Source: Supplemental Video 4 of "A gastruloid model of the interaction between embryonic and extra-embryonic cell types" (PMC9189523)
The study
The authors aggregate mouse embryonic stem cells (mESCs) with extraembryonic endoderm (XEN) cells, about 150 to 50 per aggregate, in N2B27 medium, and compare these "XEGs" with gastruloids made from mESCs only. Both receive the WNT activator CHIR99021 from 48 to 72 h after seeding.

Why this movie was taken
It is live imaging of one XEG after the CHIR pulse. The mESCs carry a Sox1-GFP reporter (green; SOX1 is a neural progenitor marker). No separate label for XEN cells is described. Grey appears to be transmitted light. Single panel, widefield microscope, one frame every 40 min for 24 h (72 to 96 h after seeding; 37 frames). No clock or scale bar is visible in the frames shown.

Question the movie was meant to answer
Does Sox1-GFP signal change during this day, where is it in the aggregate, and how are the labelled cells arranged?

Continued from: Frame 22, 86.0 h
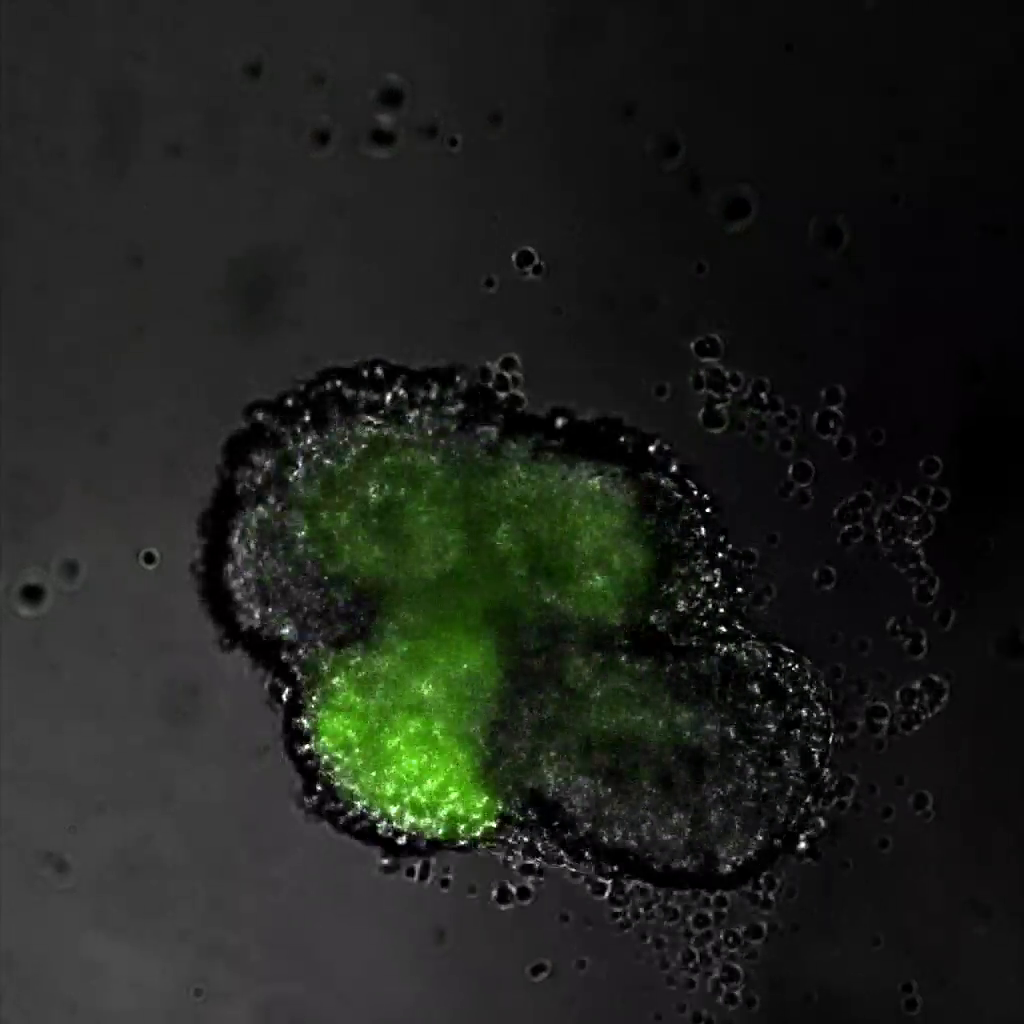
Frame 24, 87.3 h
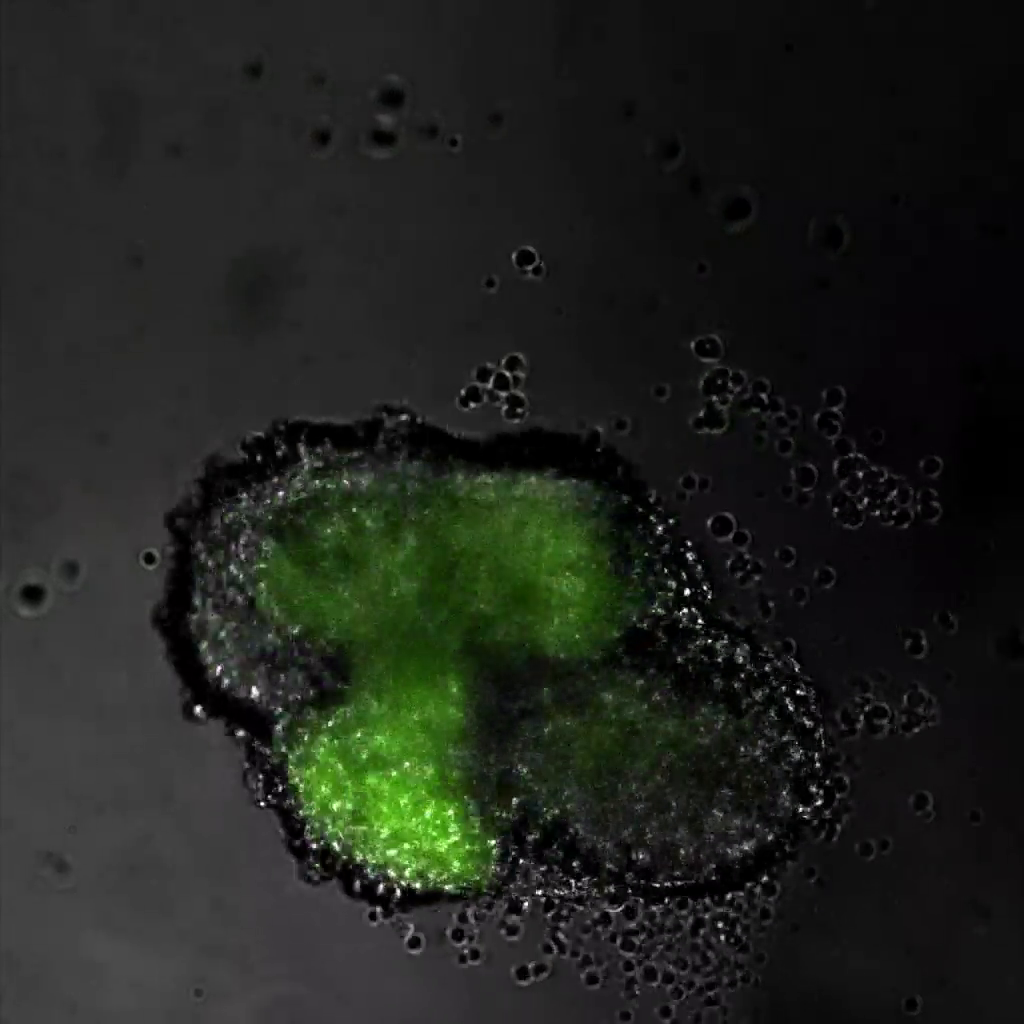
The Sox1-positive tissue keeps its branched layout, with the bright domain joined through a column-like neck to the weaker territory, but that territory's division into two masses is less certain than I suggested. The dim band between them is still clear at 86.7 h, then partly fills by 87.3 h, leaving a more continuous arch over the neck. Cells may be joining across the gap or accumulating GFP there. However, the band fades as the aggregate makes its larger shift and its outline flattens, so a tilt that overlays tissue at different depths is at least as likely.

The Sox1-negative wedge and the border with the other lobe persist, so the cell populations stay segregated despite this movement. The other lobe's faint internal patch also persists and looks broader, which makes real low-level or deeper Sox1 signal more plausible without proving new expression. The withdrawing flank again uncovers a group of loose cells, while the advancing flank meets those already outside, so their number still does not measure cell death.

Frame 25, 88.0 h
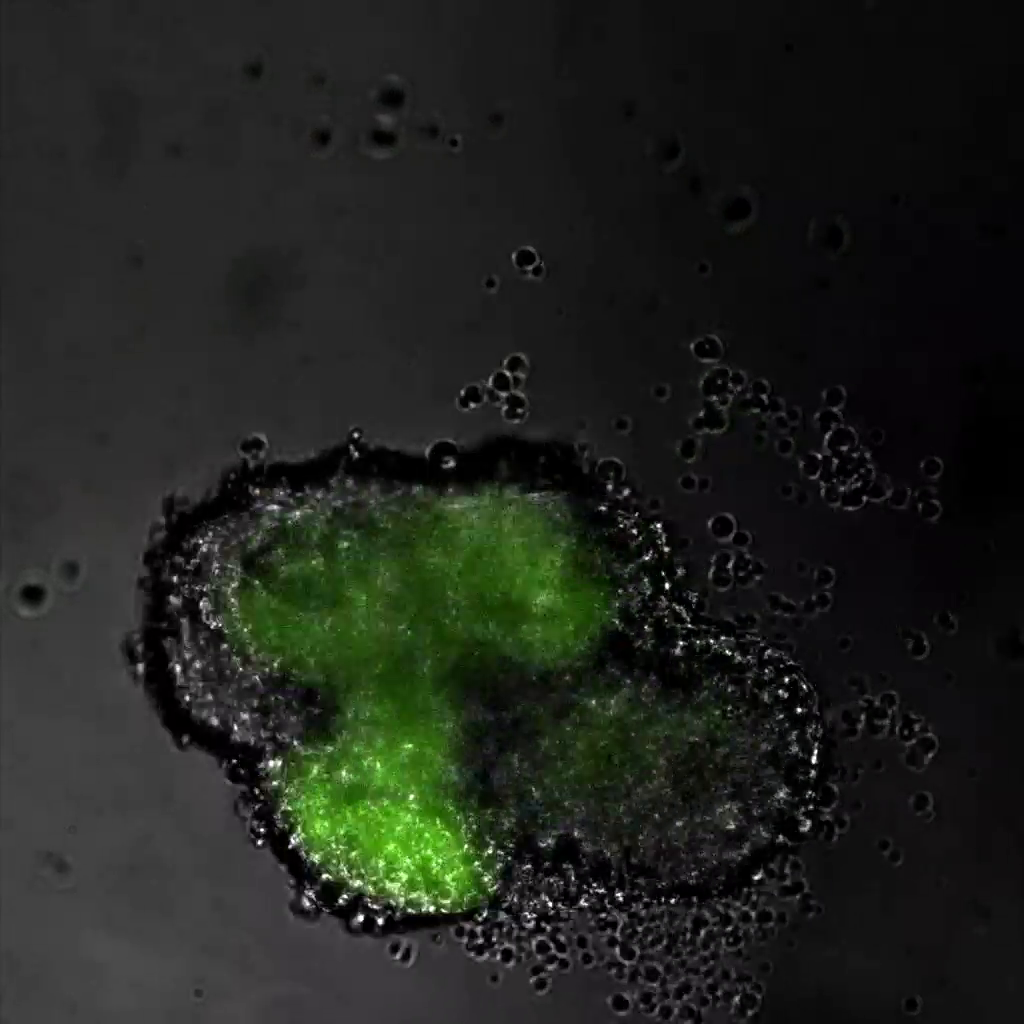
The Sox1-positive tissue keeps its branched arrangement, and the weaker territory stays a continuous arch above the neck. Because the gap between its two masses does not reopen, this favours one connected neural-like territory with rounded ends over two separate domains, although overlap in depth could still hide a gap. A dark, wedge-shaped cleft is now clear at the arch's outer end, with GFP-positive tissue on either side. It could be a fold, the start of a cavity or a pocket of Sox1-negative cells. Along the arch's outer curve, a textured line in transmitted light follows the edge of the GFP signal, separating it from the negative rim. This suggests a real tissue interface, perhaps between sorted cell states or along XEN-derived matrix, but neither XEN cells nor matrix is labelled.

The arch has brightened by about a quarter since 86.0 h while the bright domain has dimmed slightly, so a change that brightens everything alike cannot explain the arch's gain; accumulating reporter or a change in depth could. The other lobe's faint patch persists without clear gain. Loose cells crowd more densely beneath that lobe, probably gathered partly by the aggregate's continuing movement.

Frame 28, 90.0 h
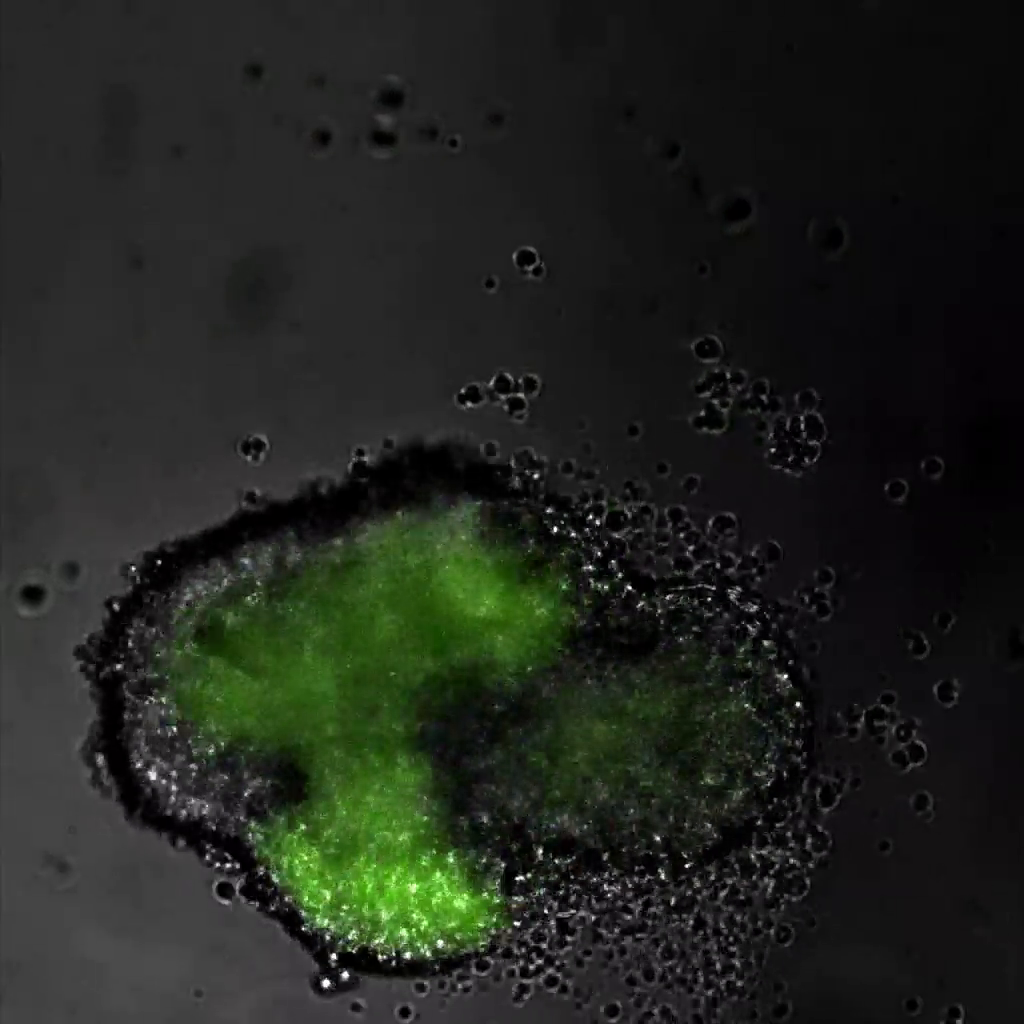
The Sox1-positive tissue keeps one connected, branched form while the whole aggregate enlarges modestly. The weakly positive lobe and the bright bulge both reach farther out, while the far end of the other lobe stays almost in place, so this is more than bodily sliding. Growth could contribute, as could lobes spreading apart or the aggregate flattening.

The arch and neck now carry fuller, more even signal, making the join to the bright domain clearer and again favouring one continuous neural-like territory. GFP accumulation over two hours is plausible, but the arch also swings relative to the rest, so a change in depth could brighten it. A small dark cleft persists in the arch's outer end; it may be a fold or trapped Sox1-negative cells.

The other lobe's faint patch spreads farther toward its end, strengthening the case for low or deeper Sox1 signal there. The negative wedge, rim and inter-lobe border all persist, so segregation holds. Loose cells crowd the flank the arch is leaving, consistent with uncovering, though added shedding is possible.

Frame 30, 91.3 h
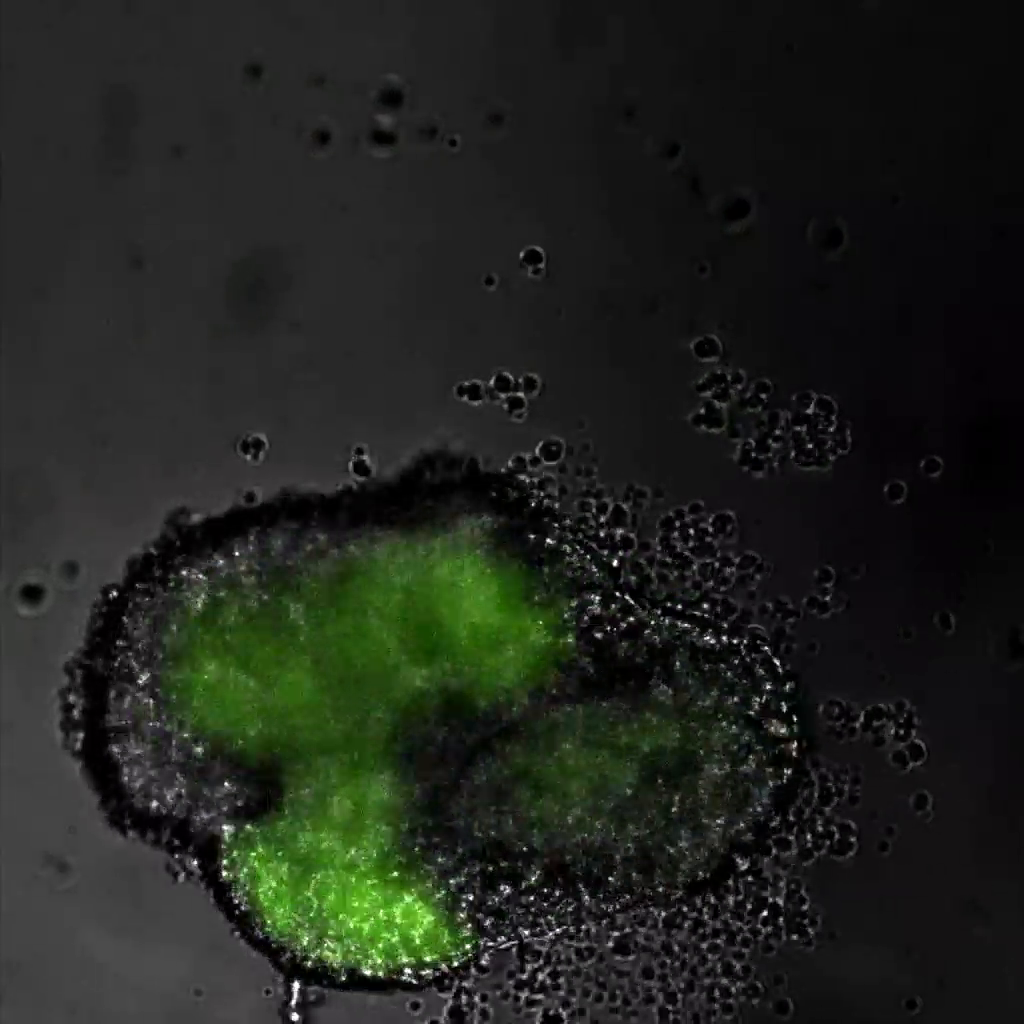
The lobe that had been mostly Sox1-negative now shows internal organisation: its faint Sox1-GFP signal lies within an oval inner mass, set off from the Sox1-negative tissue beside the neck by a curved dark line that appears at 90.7 h and sharpens by 91.3 h. A layered arrangement, with weakly neural-like tissue inside a negative covering, would fit cell sorting or XEN-derived matrix at the interface. Its signal is not clearly brighter, however, so a focus change revealing an existing boundary is as likely as new structure.

The main Sox1-positive territory stays connected, although its neck narrows slightly and the arch again looks brighter at its two ends than between them. The cleft at the arch's outer end is still visible at 90.7 h and fades by 91.3 h, so it may be a shallow fold or may have moved out of focus. The Sox1-negative rim looks broader there, arguing against neural identity spreading outward. The bright bulge and arch-bearing lobe shift together, slightly farther than the other lobe, continuing the modest spreading.

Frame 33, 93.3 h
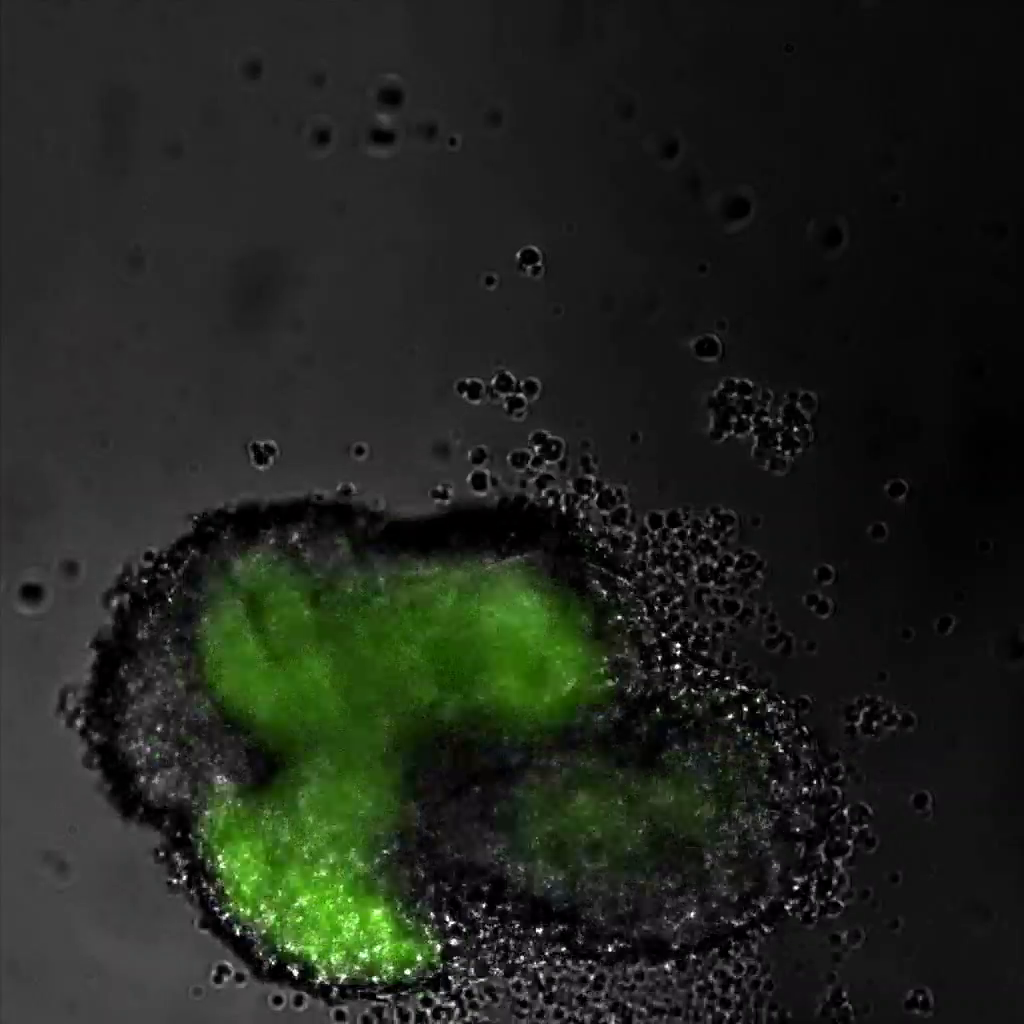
The Sox1-positive arch now shows an internal gap, the best hint so far that the neural-like tissue may be organising as an epithelium. A narrow dark slit appears in one end of the arch at 92.0 h, sharpens by 92.7 h and persists at 93.3 h, with GFP-positive tissue on both sides. It could be a slit-like lumen, a fold or a strip of Sox1-negative cells. Neural epithelia elsewhere enclose lumens, but no apical marker shows cell polarity here. It lies in the same end as the cleft seen from 88.0 to 90.7 h and is probably the same feature returning to focus, which favours a real structure.

The arch keeps gaining reporter signal, about 10% in these two hours and most at the slit-bearing end, while the bright domain barely changes; gradual Sox1-GFP accumulation would do this. The arch's ends become smoother and better defined while its outer flank flattens, so reshaping or a slight turn could have exposed the slit. The neck and negative wedge persist, keeping the territory connected and segregated. The other lobe's faint signal does not strengthen, and the dark line around its inner mass becomes less distinct, which suggests that line was partly focus-dependent.

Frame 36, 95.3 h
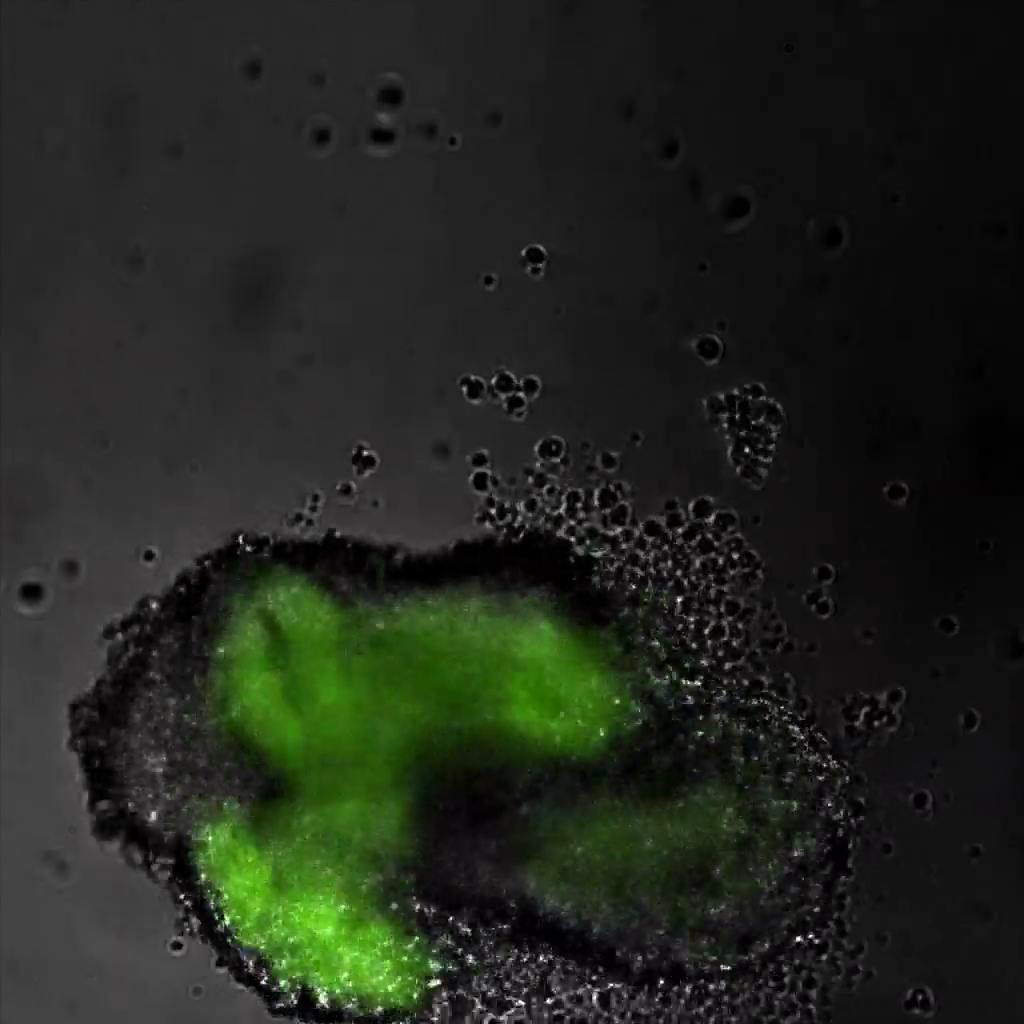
The Sox1-positive arch keeps its internal slit, which now reads as a real tissue feature rather than a passing focus effect. The slit travels with the moving tissue and looks longer by 95.3 h, running along the arch's end toward the neck. GFP-positive tissue flanks it on both sides and caps its outer tip as a smooth dome. Two cell layers around a narrow lumen would look like this; in culture, Sox1-GFP progenitors elsewhere form rosettes with apical N-cadherin and ZO-1 around a central lumen (PMC2709448). A fold or a line of Sox1-negative cells remains possible without an apical marker.

The arch brightens by a further 13% or so in two hours, with both ends gaining, although its measured area hardly changes. Signal rising within a territory of steady size favours accumulating reporter over fresh tissue turning into view, though the bright domain also recovers some signal, so focus may add a little.

The arch's opposite end tapers toward the other lobe, yet Sox1-negative tissue still separates them, so the populations stay segregated. The other lobe's weak signal becomes more diffuse without clearly brightening.

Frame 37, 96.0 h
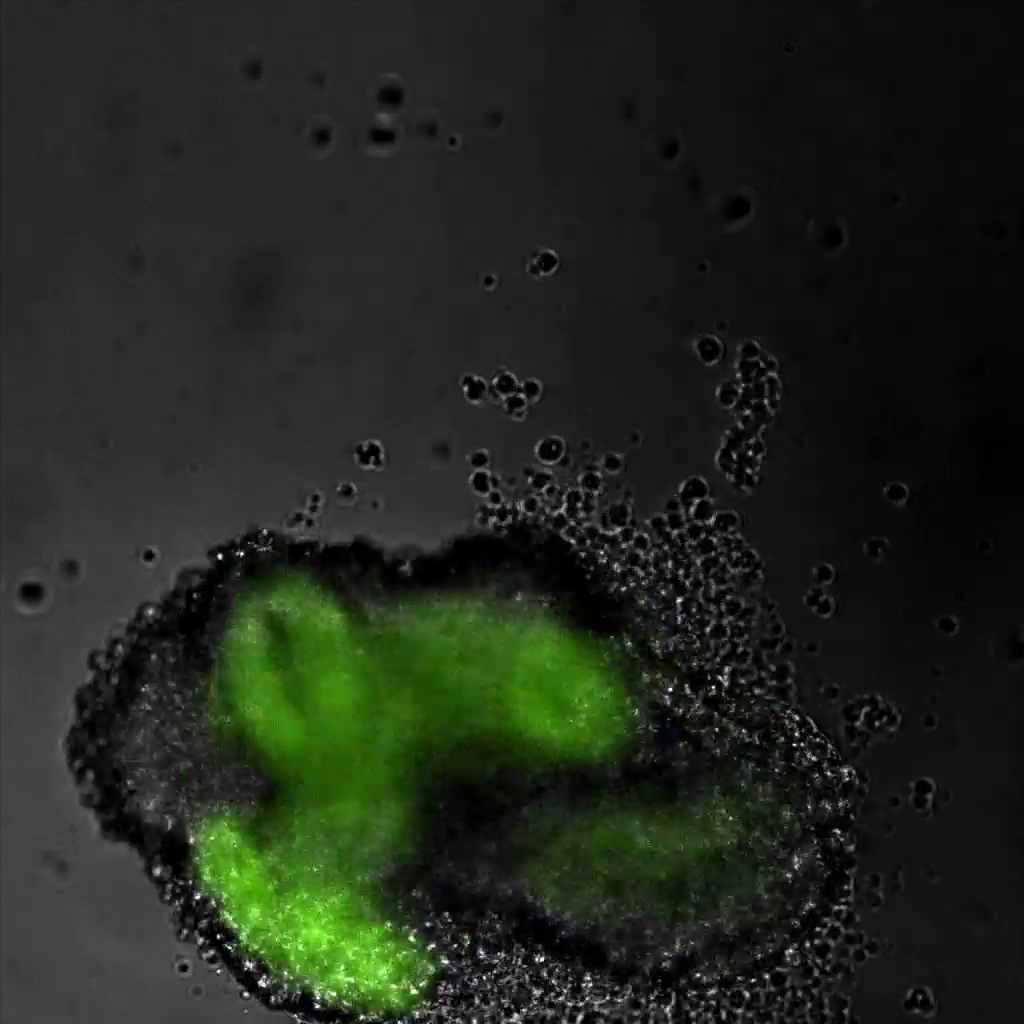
The Sox1-positive territory ends the day as one branched domain whose slit-bearing end increasingly resembles a neural-like epithelium. The slit persists and its two GFP-positive flanks stand out more clearly, joining in a smooth cap at the outer tip. This end is also better set off from the rest of the arch by a notch on its outer side, and the aggregate's outline dips nearby. Cohesion and folding of an epithelial sheet around a narrow lumen could produce this form, though a slight focus change could sharpen it. The opposite end shows a small dim core inside a brighter border, too weak to call a second lumen.

The bright domain, neck and negative wedge hold their arrangement, and the other lobe's weak signal gains only a little. Since 86.0 h the arch's reporter signal has nearly doubled, rising step by step, while the bright domain dipped and then returned to about its starting level. That steady, local gain makes continuing Sox1-GFP accumulation the likeliest cause; reorientation and depth probably affect how much tissue is seen. The role of the unlabelled XEN cells cannot be assigned here.

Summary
The aggregate combines mESCs, which can become neural when WNT signalling is low, with XEN cells, which express the WNT antagonist Dkk1 and a laminin gene (PMC2919048). At 72.0 h, Sox1-GFP already marks one central domain and two small foci, so some mESC descendants were probably neural despite the CHIR pulse. The foci join the domain by 78.0 h, and it becomes a compact bulge on one flank by 81.3 h, consistent with cohesion among like cells. A furrow opposite it, distinct from 76.0 h, leaves the aggregate two-lobed. A weaker Sox1-positive territory builds up in one lobe from about 82.0 h and widens as the aggregate turns at 84.0 h. It resolves into an arch joined to the bulge through a neck, and its signal nearly doubles between 86.0 and 96.0 h. A cleft shows at one end of the arch from 88.0 to 90.7 h, and a slit in the same end from 92.0 h. The other lobe gains a faint, separate signal. By 96.0 h, neural-like tissue is branched and partly epithelium-like, beside persistent Sox1-negative tissue. GFP-negative rounded cells collect outside.

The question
The movie largely answers this. Sox1-GFP does change: its visible area is level until about 82 h, then roughly triples by 96.0 h. Most of the gain is in the arch, which rises from about 40% to 80% of the bulge's intensity while the bulge ends near its 86.0 h level. A steady gain confined to one territory points to new reporter accumulation; turning, depth and growth still affect how much area is seen. The timing fits mESC monolayers in N2B27, where Sox1-GFP-positive cells increase from day 3 to a peak at day 4 (PMC2709448). The other two movies in this group also brighten. The bright cells sit at one flank, weaker tissue fills the interior of the neighbouring lobe, and a negative wedge and rim persist. The slit with GFP-positive flanks suggests an epithelium but does not prove one. The bulge nears the edge of the field late on. One aggregate without an mESC-only control cannot show what XEN cells contribute, and mESC-only gastruloids given the same pulse also express Sox1-GFP by 120 h (PMC5702072).

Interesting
1. A slit lies within one end of the arch from 92.0 to 96.0 h and moves with the tissue; a cleft in the same end at 88.0 h is probably its first sign. It could be a neural-tube-like lumen. I am moderately confident that it is a real structure, but less so that it is a lumen. Confocal sections stained for apical ZO-1 or aPKC, N-cadherin and laminin would test this.

2. The arch starts dim and catches up with the bulge. It may have started Sox1 later, after WNT activity fell, or may have risen toward the focal plane. Confidence in later expression is moderate; confidence that falling WNT caused it is low. Light-sheet imaging with a constitutive nuclear marker and a WNT reporter, or photoconversion of existing reporter protein, would separate new expression from depth.

3. The loose cells show no GFP above background and crowd mainly around weakly positive or negative lobes. Sox1-negative cells may be lost selectively, but dying cells can lose GFP, and aggregate movement also uncovers and gathers cells. Confidence is low. Labelled XEN cells plus a live caspase-3/7 dye would identify which lineage leaves and whether it dies.

